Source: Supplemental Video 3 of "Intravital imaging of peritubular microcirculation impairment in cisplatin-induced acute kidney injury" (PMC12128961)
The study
The authors image the exposed left kidney of living, anaesthetised male C57BL/6N mice with a video-rate laser scanning confocal microscope, and measure blood flow in the peritubular capillaries (the capillaries around the kidney tubules) after a high dose of cisplatin (20 mg/kg), which causes acute kidney injury.

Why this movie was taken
To relate capillary filling to tubule type. Anti-OAT1 antibody conjugated to Alexa Fluor 647 (red), used as a selective marker of S2 segments of the proximal tubule, was injected 24 h before imaging. FITC-dextran of 2,000 kDa (green), which labels the inside of perfused vessels, is injected through a tail vein catheter during imaging. Tubules can also be autofluorescent. Single panel; the printed clock is in seconds, from 0.000 to 14.817 s. The system captures 30 frames per second. No scale bar is visible. The caption does not give the treatment or the time after cisplatin; a cisplatin-treated mouse is likely but not confirmed. Pink and white signals are not explained by the labels.

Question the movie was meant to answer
When and where does dextran appear in the capillaries, and how does its distribution relate to OAT1-stained and unstained tubules?

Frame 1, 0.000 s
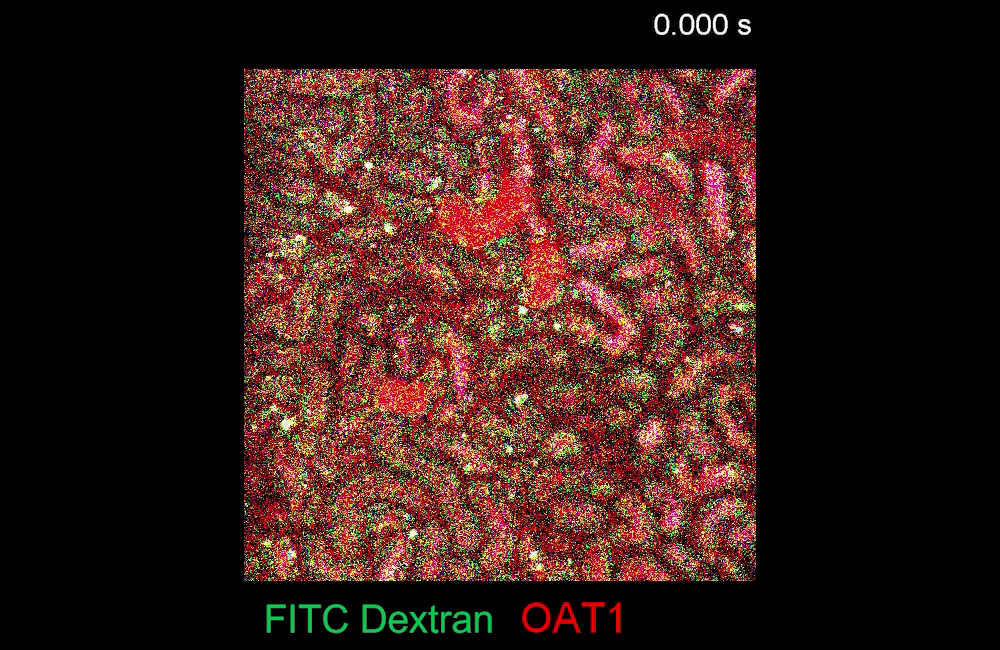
This is the superficial cortex of a living kidney, where coiled proximal tubules lie against a mesh of peritubular capillaries. Efferent arterioles feed these capillaries, which deliver oxygen to the tubule cells and carry away the water and solutes they reabsorb. OAT1 sits on the basolateral membrane, the blood-facing side, and takes up organic anions from the peritubular fluid, so an injected antibody can reach it from the capillary side. Dextran of 2,000 kDa is too large to be filtered appreciably and should stay in intact vessels. Its arrival will therefore show which capillaries receive flowing plasma, and how soon, beside S2 and other segments.

At this moment the dextran bolus has not visibly arrived: no branching capillary network stands out, and the scattered FITC-channel speckle is mostly detector noise. Dark seams between tubules probably hold capillaries whose blood is still unlabelled, so they say nothing yet about whether flow is impaired. A few profiles near the centre carry strong, fairly uniform OAT1 signal, making them the best S2 candidates. Many other tubules show weaker, mixed-channel signal that may be partly autofluorescence, so they cannot be assigned confidently. The small bright spots are already present before filling and are not evidence of perfusion; they may be autofluorescent deposits.

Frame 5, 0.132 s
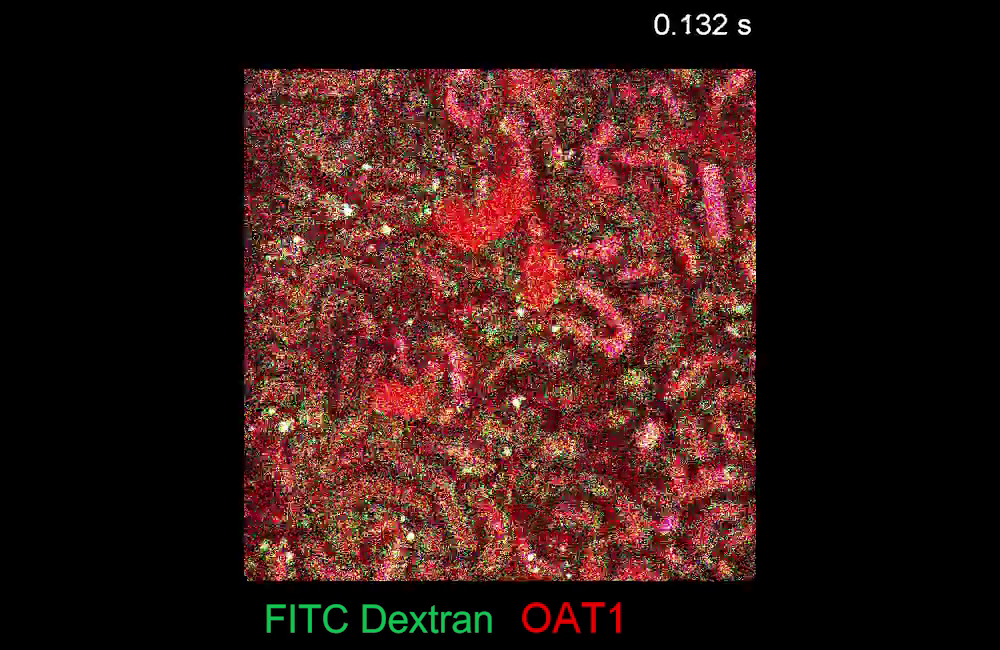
The peritubular capillaries are still waiting for the dextran: the seams between tubules stay dark and no branching network emerges over these 0.13 s. Labelled plasma has to travel from the tail vein through the right heart, lungs, left heart and renal artery before it reaches the cortex, so its absence now reflects transit time and says nothing about capillary obstruction. The slight overall darkening is mainly a change in noise and video compression, not loss of OAT1 or a fall in perfusion.

The whole tissue slides by about a tenth of a tubule's width, carrying the strongly OAT1-positive profiles with their neighbours, so the label stays with its structures while the kidney moves, probably with a breath. Their signal fills each profile instead of tracing a clear basolateral rim. Antibody taken up by the cells over 24 h, or optical blur across infolded basolateral membrane, could explain this, but the frames cannot separate the two. They remain S2 candidates, and this interval gives a pre-arrival baseline.

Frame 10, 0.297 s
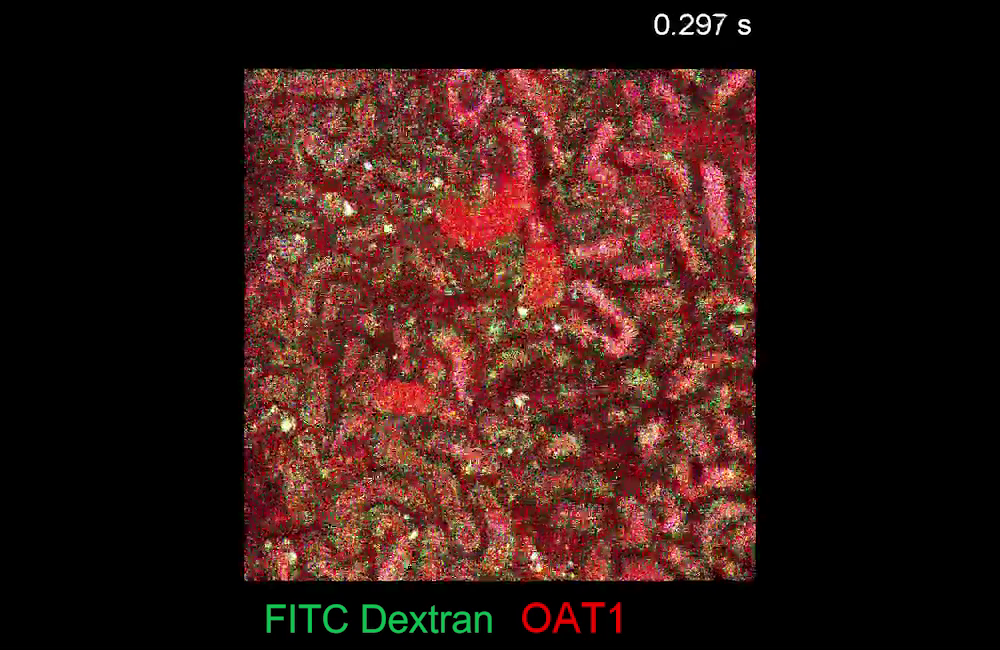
The peritubular capillaries still carry no visible dextran 0.3 s into the recording. The seams between tubules remain dark, and the slightly greener patches near a few tubules flicker without joining into a branching vessel or spreading along one, so they are not an arriving front.

The tubules themselves are now easier to separate, mostly because noise has settled, so the sharper dark seams do not show capillaries widening or emptying. Some of these gaps are broad enough to hold vessels, but unlabelled blood, interstitium and out-of-focus tissue all look alike until dextran enters.

The strongly OAT1-positive profiles slide back with the rest of the tissue after the small displacement at 0.13 s. Label cannot redistribute between cells in a fraction of a second; a breath has probably moved the kidney through the optical section and released it. Later filling should therefore be judged by continuous vessel paths, not by brightness at one fixed spot.

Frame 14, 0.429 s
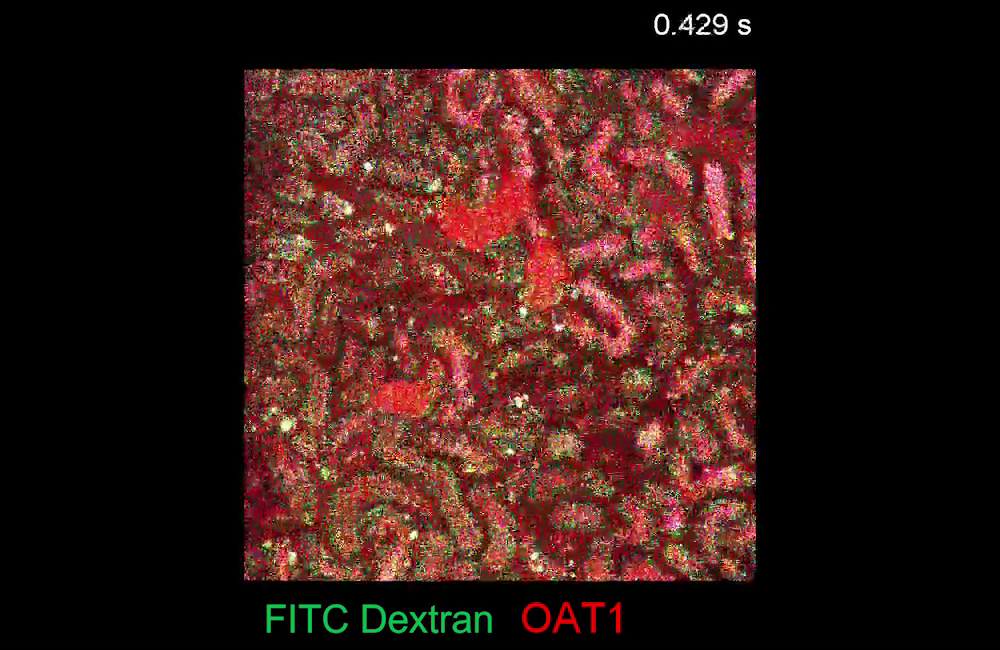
The peritubular capillaries still receive no visible dextran at 0.43 s. FITC-channel patches flicker beside some tubules, but none lengthens into a vessel or advances along a seam. The labelled plasma is probably still in transit, so capillary function beside S2 or other segments remains untested.

The near-parallel, curved bands below the smaller OAT1-rich profile are probably neighbouring loops of a convoluted tubule. They carry mixed-channel signal rather than strong OAT1, so their segment identity is uncertain. The narrow dark seams between them are plausible capillary sites to watch. A faint FITC-channel arc along one inner bend stays in place without extending, which fits tubular autofluorescence better than moving plasma.

The strongest OAT1-positive profiles persist with only small edge changes, no larger than the frame-to-frame flicker, so neither marker shows a biological change in this interval.

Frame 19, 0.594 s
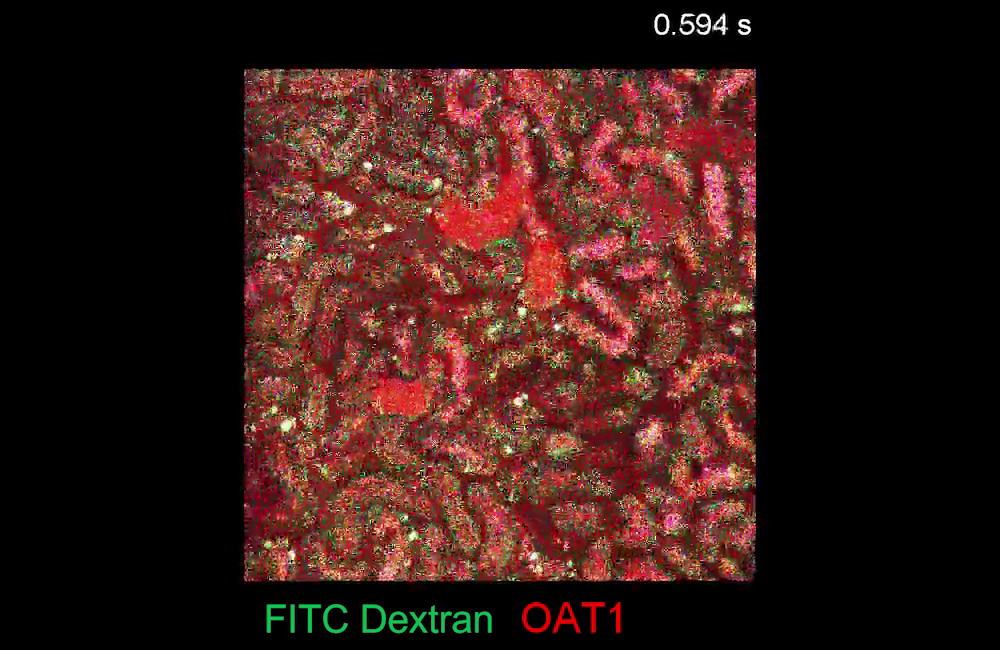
The peritubular capillaries still carry no visible dextran at 0.59 s. FITC-channel patches on a few rounded tubule profiles brighten and fade between frames, but none becomes a continuous path along a seam, so the bolus is probably still in transit.

The strongest OAT1-channel profiles raise a question about identity. They look evenly filled, but all three level off at nearly the same brightness, so display clipping could hide internal detail. Taken over these first 0.6 s, a faint FITC-channel rim, probably autofluorescent epithelium, borders parts of two of them, and the largest tapers into a limb of ordinary tubule width. Tubules are therefore likelier than vessels holding circulating antibody, although IgG commonly persists in plasma beyond 24 h. Whether the label sits in S2 cells or in a lumen is not resolved. Dextran will help: filling of their interior would favour a vessel, whereas filling only around them would favour a tubule.

The mixed-signal ring near the top surrounds a darker centre, as expected of tubular epithelium around a lumen, but its segment remains uncertain.

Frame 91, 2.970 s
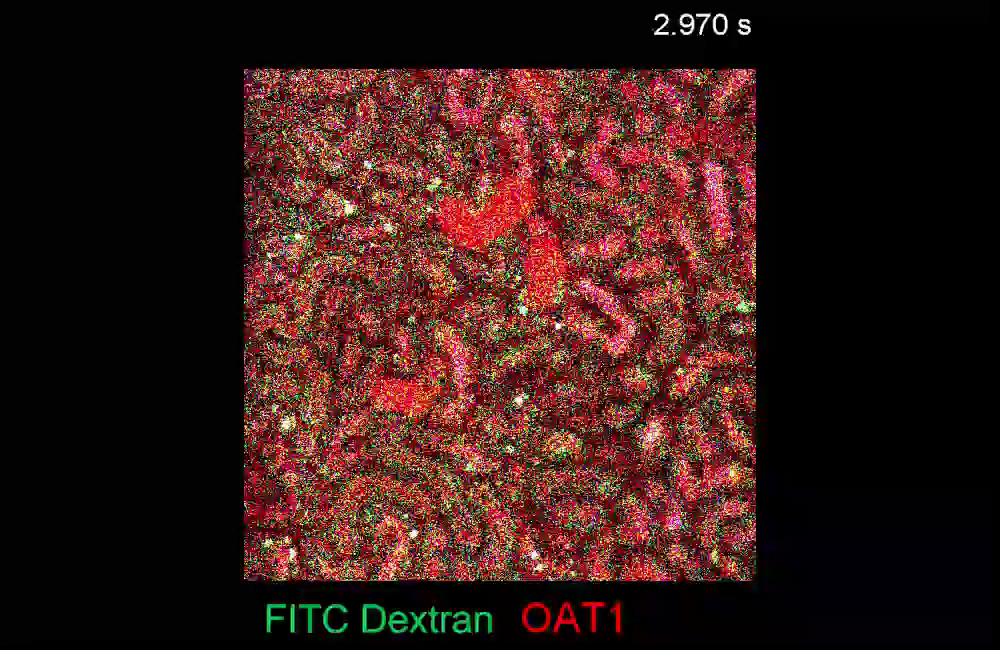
The peritubular capillaries still show no dextran at 2.97 s: the seams beside both strongly and weakly OAT1-labelled profiles stay dark, with no branching network. Because the whole field is unlabelled, a bolus that has not arrived is the simplest explanation; patchy capillary obstruction should leave some vessels filled. The time of injection relative to the clock is unknown, so this wait is not a measured transit time. The finer FITC-channel grain lies over tubules and seams alike, so it is image noise and not plasma-confined dextran.

The whole cortex now shows a rhythm: a brief sideways shift recurs about every 0.5–0.6 s, much slower than a mouse heartbeat and probably breathing. The three strongest OAT1-channel profiles ride along with their neighbours, and once this shift is allowed for they keep their shape, as expected of label fixed in tissue.

The small bright spots keep their places among the tubules over 2.4 s, which supports deposits fixed in tissue over cells carried by blood, although adherent cells cannot be excluded.

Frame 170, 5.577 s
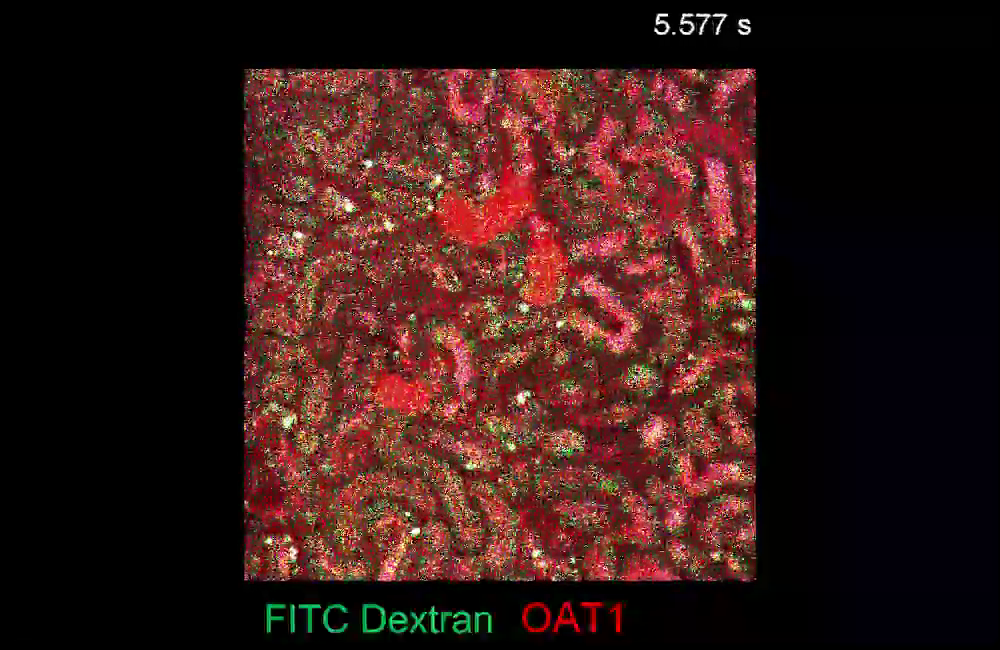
The peritubular capillaries still hold no visible dextran at 5.58 s. The seams remain dark in the FITC channel on both sides of the field, so the bolus has probably not reached this cortex, and perfusion beside any segment is still untested. The clearer tubule outlines come mainly from lower image noise.

The tubules now fall into more distinct groups. Several bent loops combine moderate OAT1-channel signal with signal from another channel, and one hairpin surrounds a dark gap; these are alternative S2 candidates. Many other loops are dimmer and more FITC-channel speckled, as autofluorescent epithelium could be. The three strongest OAT1-channel profiles carry little mixed signal inside and are wider than most of the other tubules. The faint FITC-channel rim persists on the middle and lowest of them, and the lowest runs on into a narrower, weakly labelled tubule limb. This favours tubules, perhaps with label held in a widened lumen, over antibody-filled vessels, although a vessel wall could also autofluoresce.

Dim OAT1-channel signal also fills some broad gaps between tubules, possibly from residual antibody in plasma or out-of-focus tissue. Dextran entry into these gaps and the bright profiles would test that.

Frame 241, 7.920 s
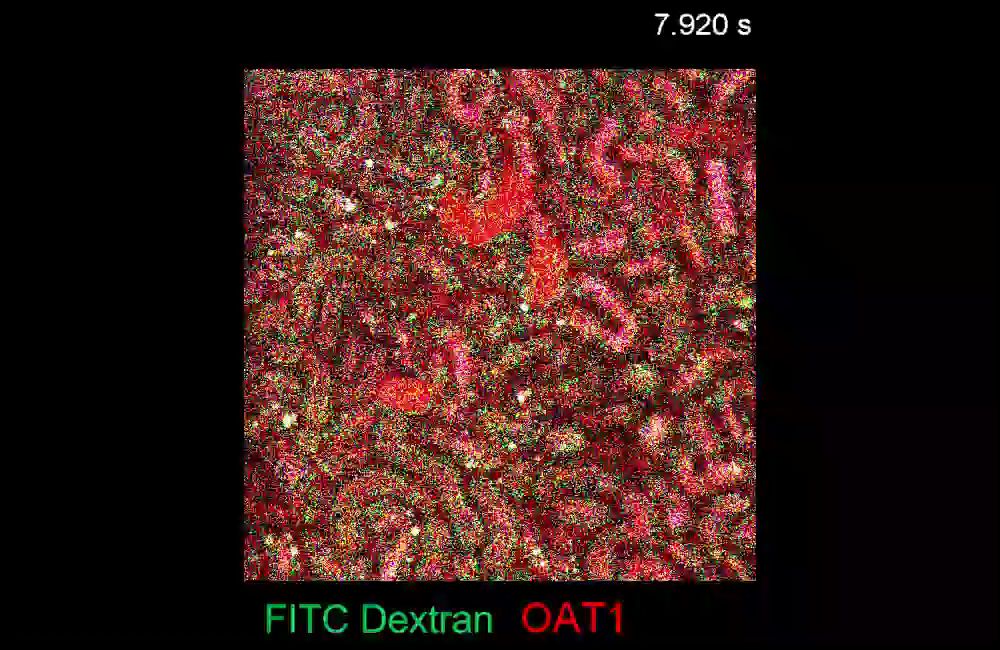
The peritubular capillaries still show no dextran at 7.92 s. The FITC-channel grain that now covers the field appears within 0.07 s over tubules and seams alike. A bolus should instead light connected vessel paths, so this is image noise. The field-wide absence still fits labelled plasma in transit, and nothing yet separates capillaries beside S2 segments from the others.

The moderately OAT1-labelled hairpin and its neighbouring loops keep their shape and label, as expected of antibody held in tubular epithelium, though autofluorescence may contribute.

The lowest strongly OAT1-positive profile appears to change outline between single frames, but the dim limb beside it only drops in and out of the noise. Averaged through the breathing cycle, its length and width stay constant while the whole tissue shifts by a small fraction of a tubule's width. It therefore gives no sign of a vessel swelling and shrinking with the pulse; a tubule carried by the moving kidney explains it better.

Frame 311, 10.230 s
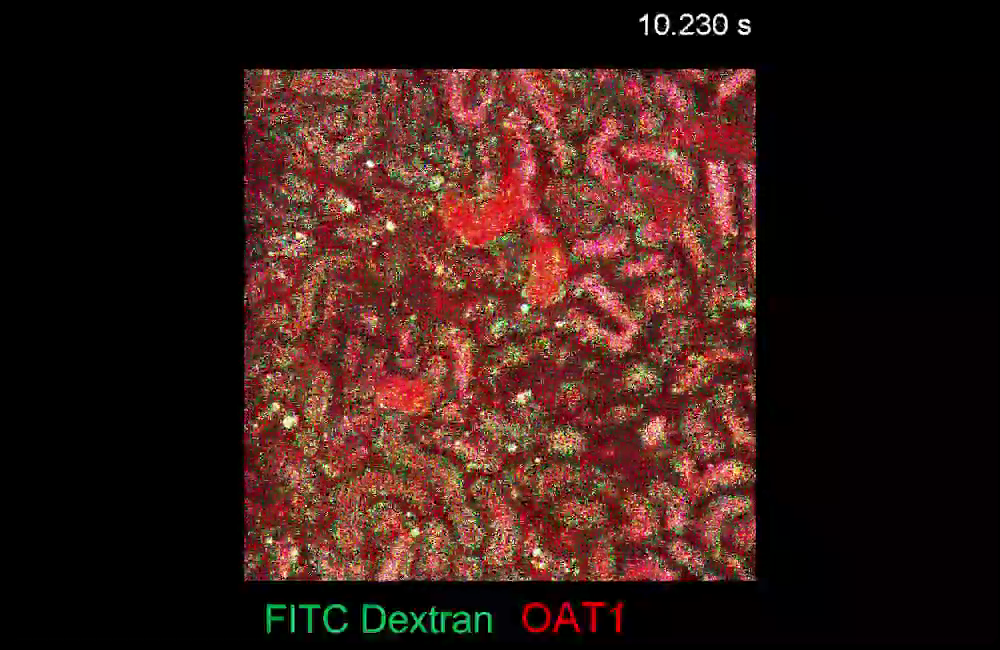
The peritubular capillaries still show no dextran filling at 10.23 s. The faint FITC-channel lines on the concentric loops in the lower cortex flicker from frame to frame, but over the whole interval they keep the pattern they have had since the start and follow tubule linings and borders. They are best read as epithelial autofluorescence. Perfusion beside any segment remains untested.

The tissue between the tubules is now easier to read, mainly because noise is lower. Several rounded, mixed-signal profiles, probably tubule loops cut across, lie in broad spaces with dim, even OAT1-channel signal. This diffuse label persists across the motion cycle, so leftover antibody in plasma or interstitium, or blur from outside the focal plane, is more likely than label bound to S2 membranes.

The kidney keeps shifting about every 0.6 s, as breathing would cause and much slower than a typical mouse heartbeat (roughly 0.1–0.2 s). The lowest strongly OAT1-positive profile keeps its length through this cycle, so neither pulsation nor label movement is evident.

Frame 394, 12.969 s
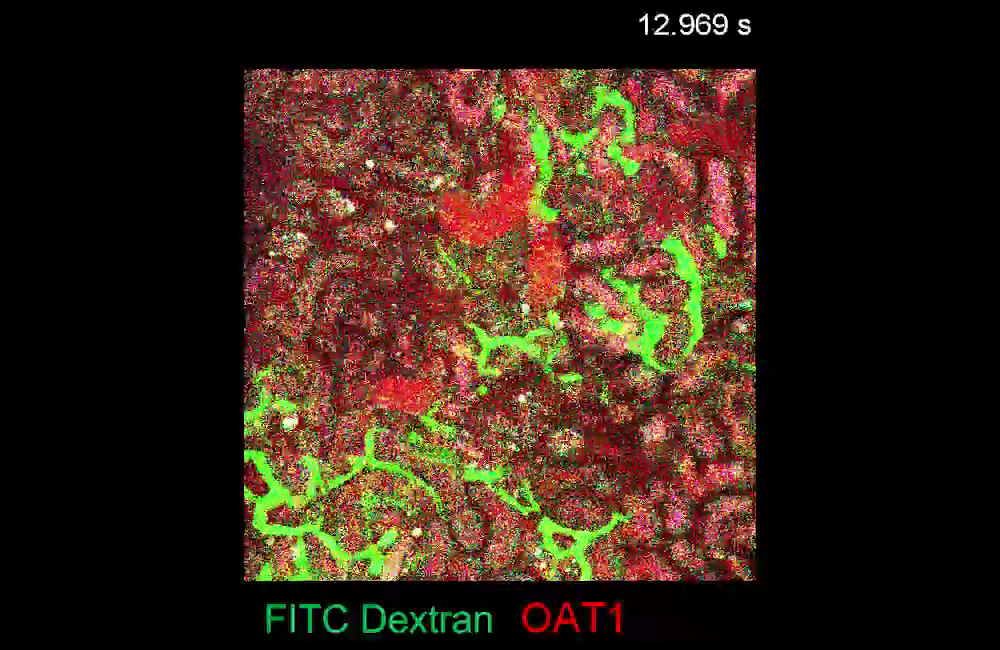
The dextran bolus has reached this cortex, and plasma is now flowing through part of the peritubular network. It first shows at about 10.5 s, almost together in two separate places, a branching mesh in the lower cortex and the channel beside the moderately OAT1-labelled hairpin. Vessels beside the largest OAT1-rich profile and around upper tubules follow within about 0.3–0.6 s, and the gap between the hairpin limbs fills from about 11.1 s. Recruitment then continues: between 12.38 and 12.97 s the dextran-filled area grows by about 40%, as branches extend and paths brighten. The sharp edges suggest that the dextran is still inside the vessels.

Filling is patchy beside both OAT1-labelled and weakly labelled tubules, while large areas remain dark. Near-simultaneous arrival in separated groups fits supply by different efferent arterioles; the dark areas could have a slower supply, blocked capillaries or vessels outside the optical section.

The three strongest OAT1-channel profiles have dextran near them but no clear interior filling. This adds to the evidence that they are tubules, although their segment is not settled and a downstream vein could fill later.

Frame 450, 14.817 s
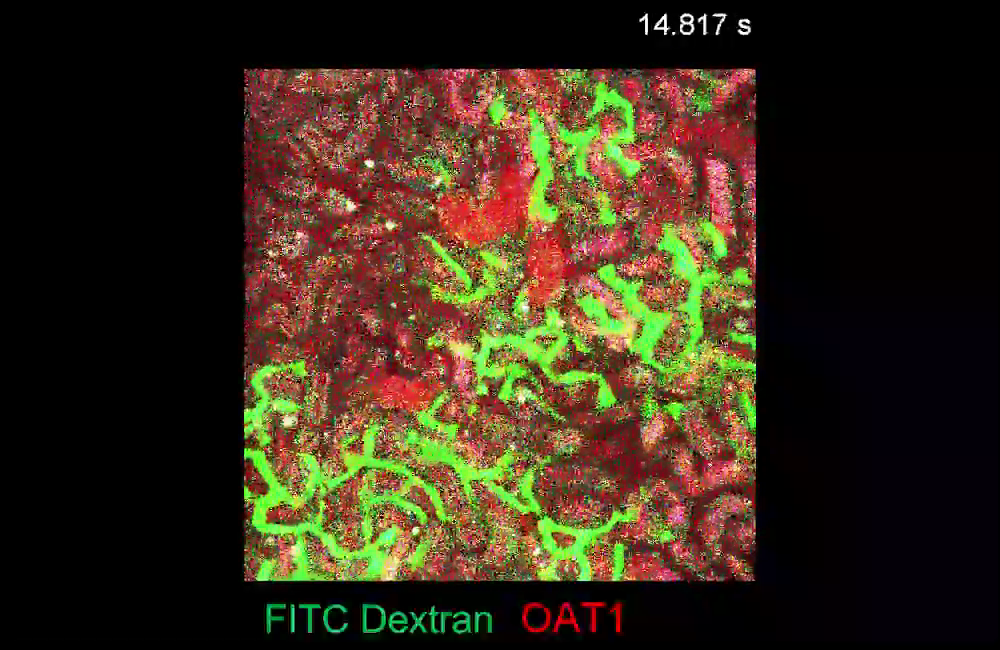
The peritubular network is still being recruited: labelled plasma has entered branches that were dark at 12.97 s, so at least some of the early patchiness was delayed arrival and not complete blockage. Dextran now fills a side branch off the channel next to the hairpin, and faintly lit inner arcs among the lower concentric loops and a fine vessel beside the largest OAT1-rich profile have become distinct. The filled area has grown by more than 70% since 12.97 s, to about 22% of the field. About three-quarters of this gain was in place by 14.22 s, but filling has not stopped: the last 0.6 s adds roughly another tenth to the filled area, at the edges of established paths and in short branches near the hairpin and centre.

The upper cortex opposite the hairpin stays largely dark, 4.3 s after dextran first appeared elsewhere. Slow supply through its own arterioles, obstruction, or capillaries outside the optical section could explain this, and the recording ends too soon to decide. Its tubules carry about as much OAT1-channel signal as the well-perfused lower loops, so this poor filling follows the region and not the OAT1 label.

Dextran still borders parts of the strongest OAT1 profiles without filling them, further favouring tubules, although an unfilled vein remains possible.

